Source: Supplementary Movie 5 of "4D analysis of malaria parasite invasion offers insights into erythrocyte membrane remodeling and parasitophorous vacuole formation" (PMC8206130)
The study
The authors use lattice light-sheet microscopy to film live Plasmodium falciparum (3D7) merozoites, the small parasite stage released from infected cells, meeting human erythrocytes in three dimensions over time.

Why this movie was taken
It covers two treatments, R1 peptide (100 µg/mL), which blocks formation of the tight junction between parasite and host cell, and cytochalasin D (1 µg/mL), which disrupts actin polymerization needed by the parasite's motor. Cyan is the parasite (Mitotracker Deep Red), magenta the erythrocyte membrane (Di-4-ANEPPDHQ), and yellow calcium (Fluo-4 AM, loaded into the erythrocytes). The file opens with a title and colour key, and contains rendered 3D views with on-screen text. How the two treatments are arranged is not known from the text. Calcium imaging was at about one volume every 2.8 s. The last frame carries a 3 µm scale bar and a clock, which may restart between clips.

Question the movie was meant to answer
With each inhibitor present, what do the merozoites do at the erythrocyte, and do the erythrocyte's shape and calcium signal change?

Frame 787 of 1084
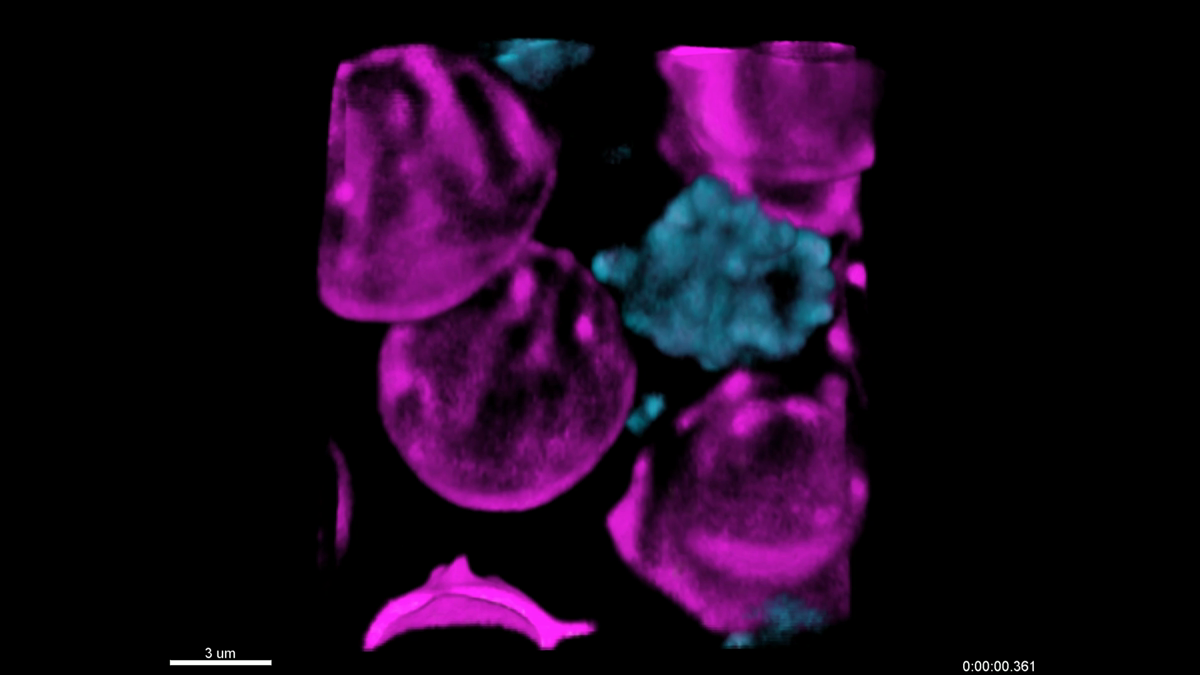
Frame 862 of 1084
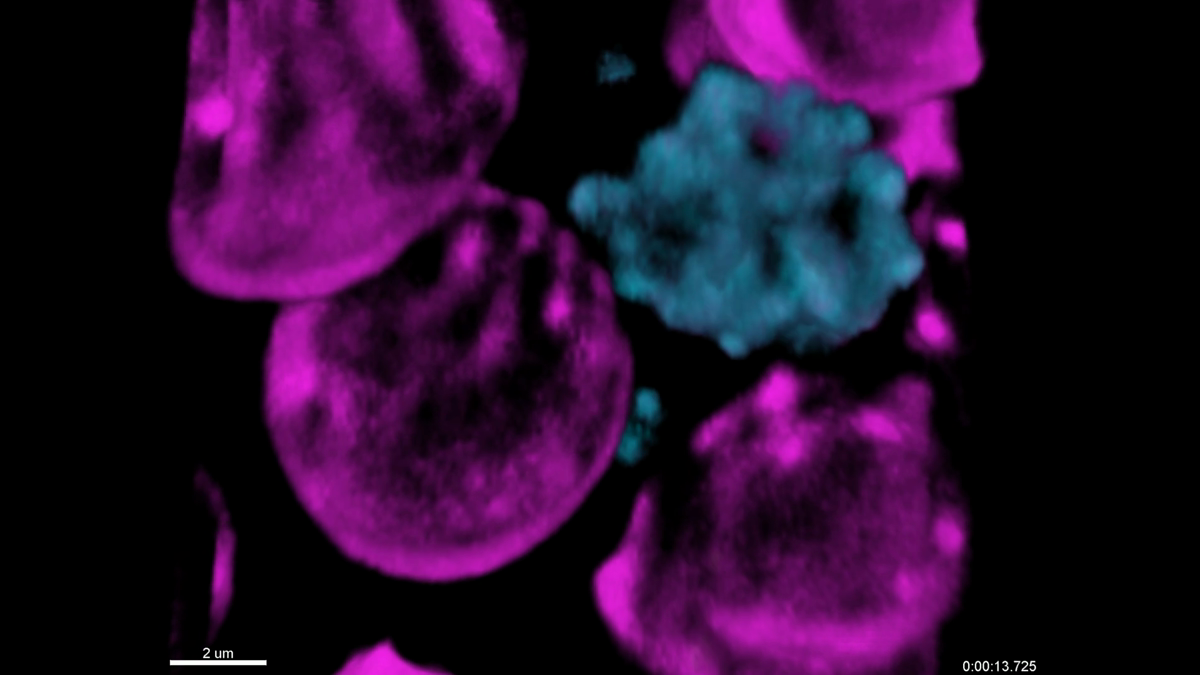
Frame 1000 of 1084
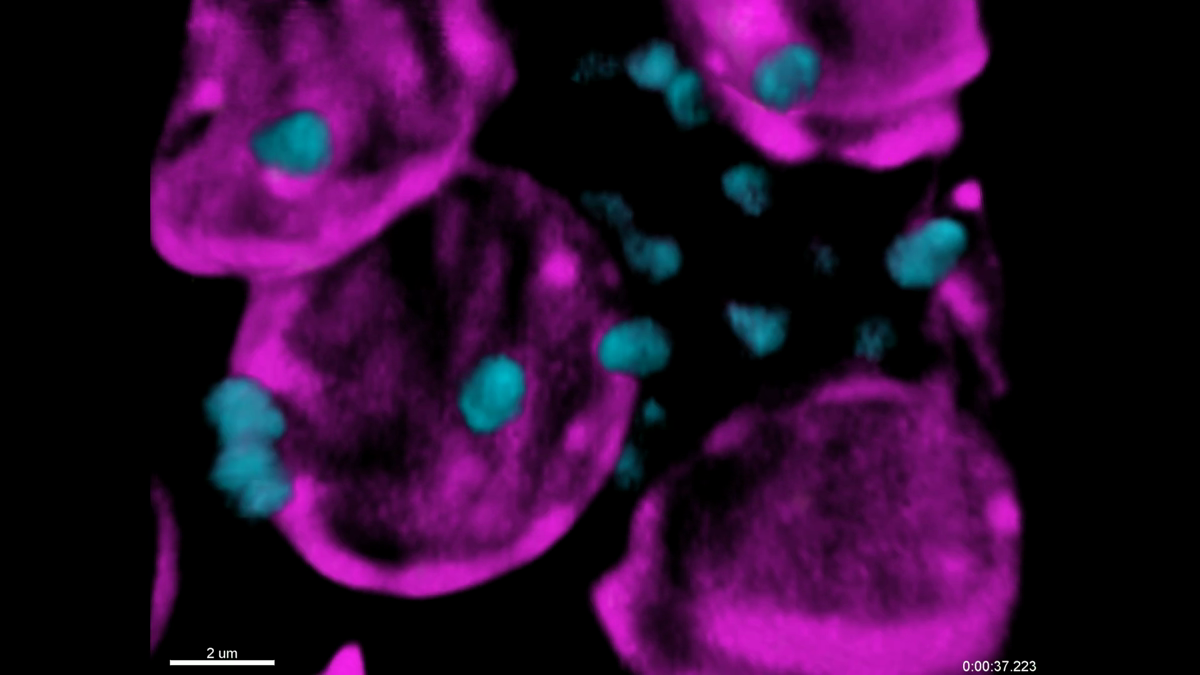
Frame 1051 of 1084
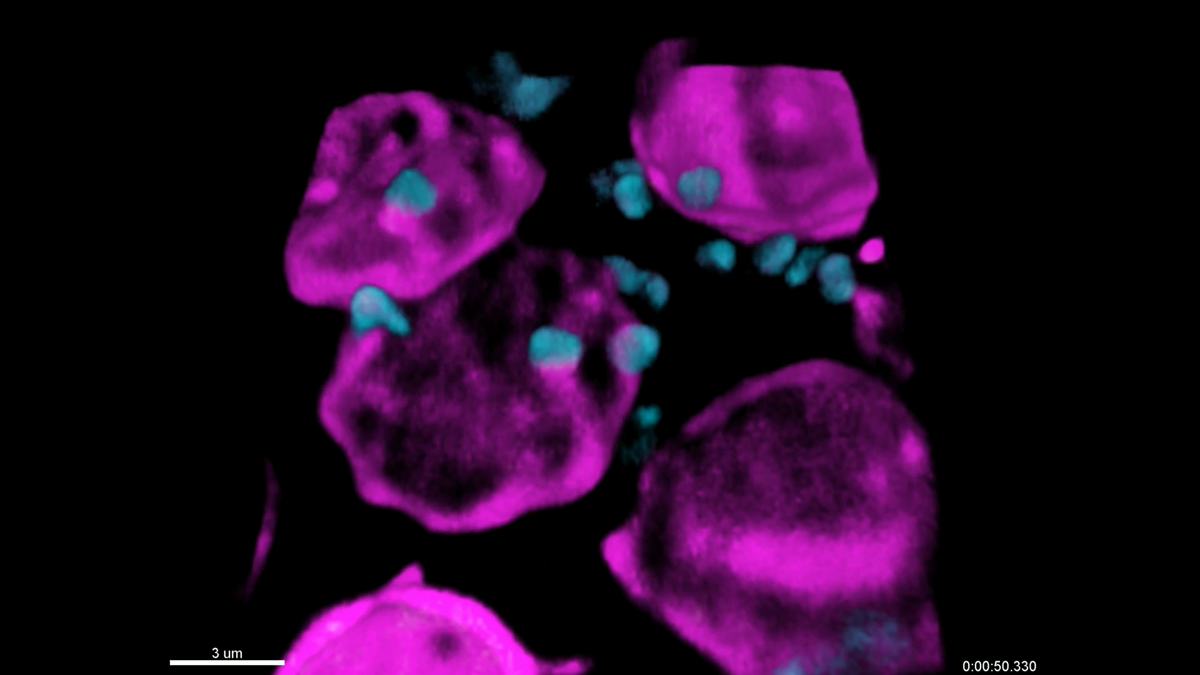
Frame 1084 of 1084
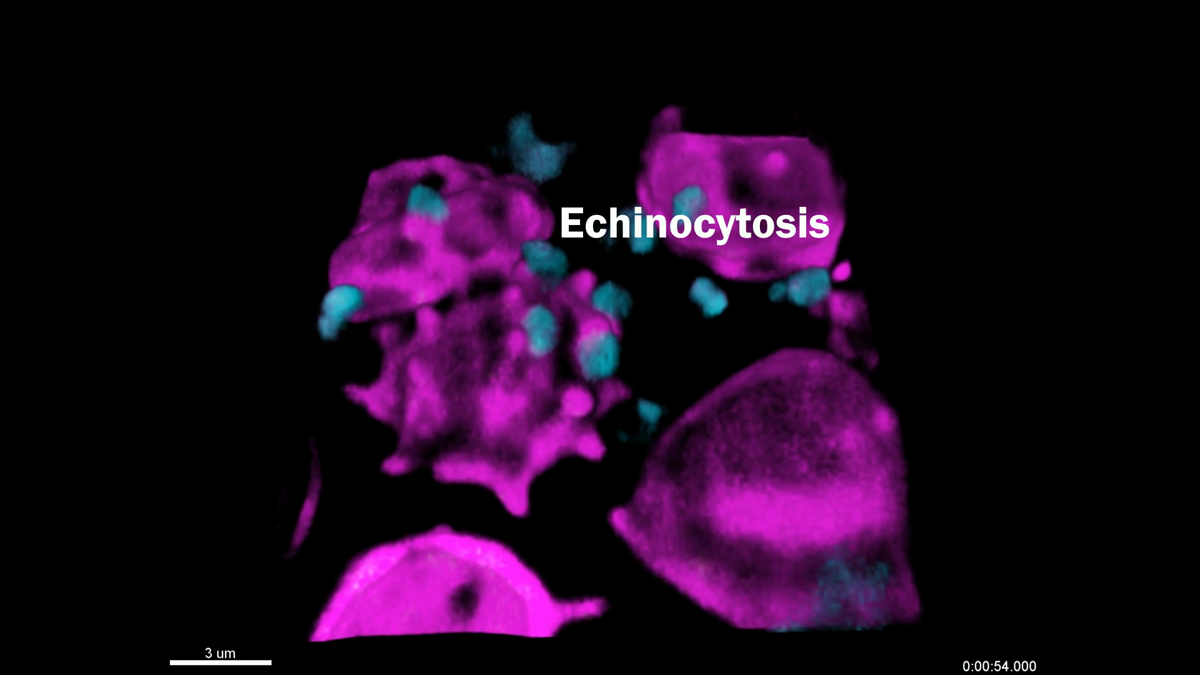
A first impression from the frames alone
Many merozoites contact one host, one calcium signal is evident, and crenation is fast. Seen: several merozoites touch or overlie this erythrocyte at 26–34 s, yet the sheets show just one contact spot. The host is scalloped at 50 s and spiky at 54 s, about 20–27 s after the spot, against about 60 s for the attempted-entry R1 host. Inference: material from several parasites may add together and shorten the delay even if only one shows a pulse. The notes offered chance or host condition, not contact number.

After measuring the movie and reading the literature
Fast cell spiking is a clock error
One red blood cell touched by many drug-treated malaria parasites seemed to turn spiky in only 20–27 seconds, but that clip's clock counts one "second" per image volume taken about 2.9 seconds apart, so the true delay is about 60–78 seconds, no faster than the comparison cell.

The test that the additive idea needs, contact number against pulse-to-crenation delay across many cells, could not be run from these movies. The part that could be checked, the fast crenation, came out against it.

When a malaria merozoite latches onto a red cell, a pinpoint calcium signal appears and the cell later turns spiky. The first reader saw one cytochalasin D host touched by many merozoites, with one calcium spot, spiky after only 20–27 s, and suggested that several parasites' material adds up.

The scene is real for this 1 host. There are 5–10 merozoites projected over or at it for about ten volumes, then mostly 1–5, two clearly persistent. These are overlaps, not proven contacts. One strong calcium spot appears in volume 27. The outline roughens from volume 48–49 and is spiky by 52–54.

The speed is not real. The image changes volume once per displayed second and ends at exactly 54.000, while the paper states about 2.8 s per volume. Fig. 3c shows this same event with echinocytosis 1 min 17.76 s after flux, 27 x 2.88 s, matching the movie's 27 volumes. The true delay is about 60–66 s to scalloping and 72–78 s to spicules. The R1 host, whose clip does run at about 2.9 s per volume, takes about 50–55 s and 58–64 s. So the multi-contact host is, if anything, slower. Fig. 3b gives an even shorter R1 time (34.56 s) than the clip; this mismatch is unresolved but does not help the idea.

What remains is ordinary. Published cytochalasin D delays run from about 35 to 240 s with a mean near 118 s. In favour of the idea, this host is on the quick side. Against it, the only other cytochalasin D clip opened (Movie 7) holds 1 pair: the host with about 5–6 early overlaps took about 51 volumes from its own small calcium spot to scalloping, its single-merozoite neighbour about 44–45. The more-contacted host did start scalloping 1–3 volumes earlier in absolute time, but its spot came about 9 volumes earlier. One pair, with one spot seen in a single sampled frame, is weak evidence.

Seen: a mis-scaled clock in this clip, and the same one-second step in Movie 7. Untested: why the clock is wrong, and whether contact number matters. Supplementary Fig. 3c shows a similar, possibly identical, untimed event. The nearest other paper opened, PMC4344246, already reports calcium spots and echinocytosis under cytochalasin D. Nothing biological is left as new; the useful caution is not to compare clocks between Movie 5's two clips.

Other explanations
1. Several merozoites' material adds up and shortens the delay. The needed test (contact number and pulse count against delay over many cells, raw data) could not be run. For: many early contacts; this host's 60 s is quicker than the paper's CytD mean of about 118 s (Fig. 4a, by eye). Against: delay is not shorter than R1; one strong flux on this host; in the 1 pair available (Movie 7) the more-contacted host took longer from its own spot (about 51 versus 44–45 volumes). In the other direction, that left host began scalloping 1–3 volumes before its neighbour in absolute time, because its spot came about 9 volumes earlier; it became fully spiky later. About 3%.

2. Ordinary spread between cells. Fig. 4a CytD points run about 35–240 s and this cell lies inside. Covers what remains after correction; about 90% for the residual.

3. The clip really was acquired at 1 s per volume. Against: Fig. 3c labels and stated interval. About 2%.

4. Missed faint pulses. Possible: display thresholds and 2.88 s sampling; Fig. 3c shows small yellow specks on neighbouring cells. Not excluded, not needed.

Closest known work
PMC8206130 (source, opened): the same event with the correct delay in Fig. 3c and CytD delay distributions in Fig. 4.

PMC4344246 (Weiss 2015, passages opened), nearest other paper: CytD-treated merozoites give a punctate calcium signal and cause echinocytosis in a similar time to untreated ones; in 75% of CytD cases with a signal echinocytosis follows. Differs from the source paper, which finds CytD slower; no contact-number test in the passages read.

PMC6750612 (RAMA, passages opened): RAMA-null merozoites contact and deform cells but caused no echinocytosis in 20 egress events.

Left as new: nothing biological; only the note that the movie clock is mis-scaled.

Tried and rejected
My first report said the single-merozoite host in Movie 7 crenated slightly before its neighbour. A closer look shows the more-contacted neighbour began scalloping 1–3 volumes earlier, though it became spiky later; I withdraw that wording and use delay from each host's own calcium spot instead. The first report also gave the neighbour's flux time as unknown; a candidate spot was then found.

Outline scripts failed in a check (formatting) and a check (interior dark areas); in a check frames 993 and 1035 are fit failures, 1001 is raised by a merozoite and 1065 by a broken outline. A check output was truncated, so the CytD detector was rerun in a check. Movie 4 clock crops missed the clock; no Movie 4 delays used. Other yellow detections in Movie 7 (frames 2156, 2201, 2206) are off the cells or isolated specks. Searches gave no title or abstract on contact number versus delay; open papers only.

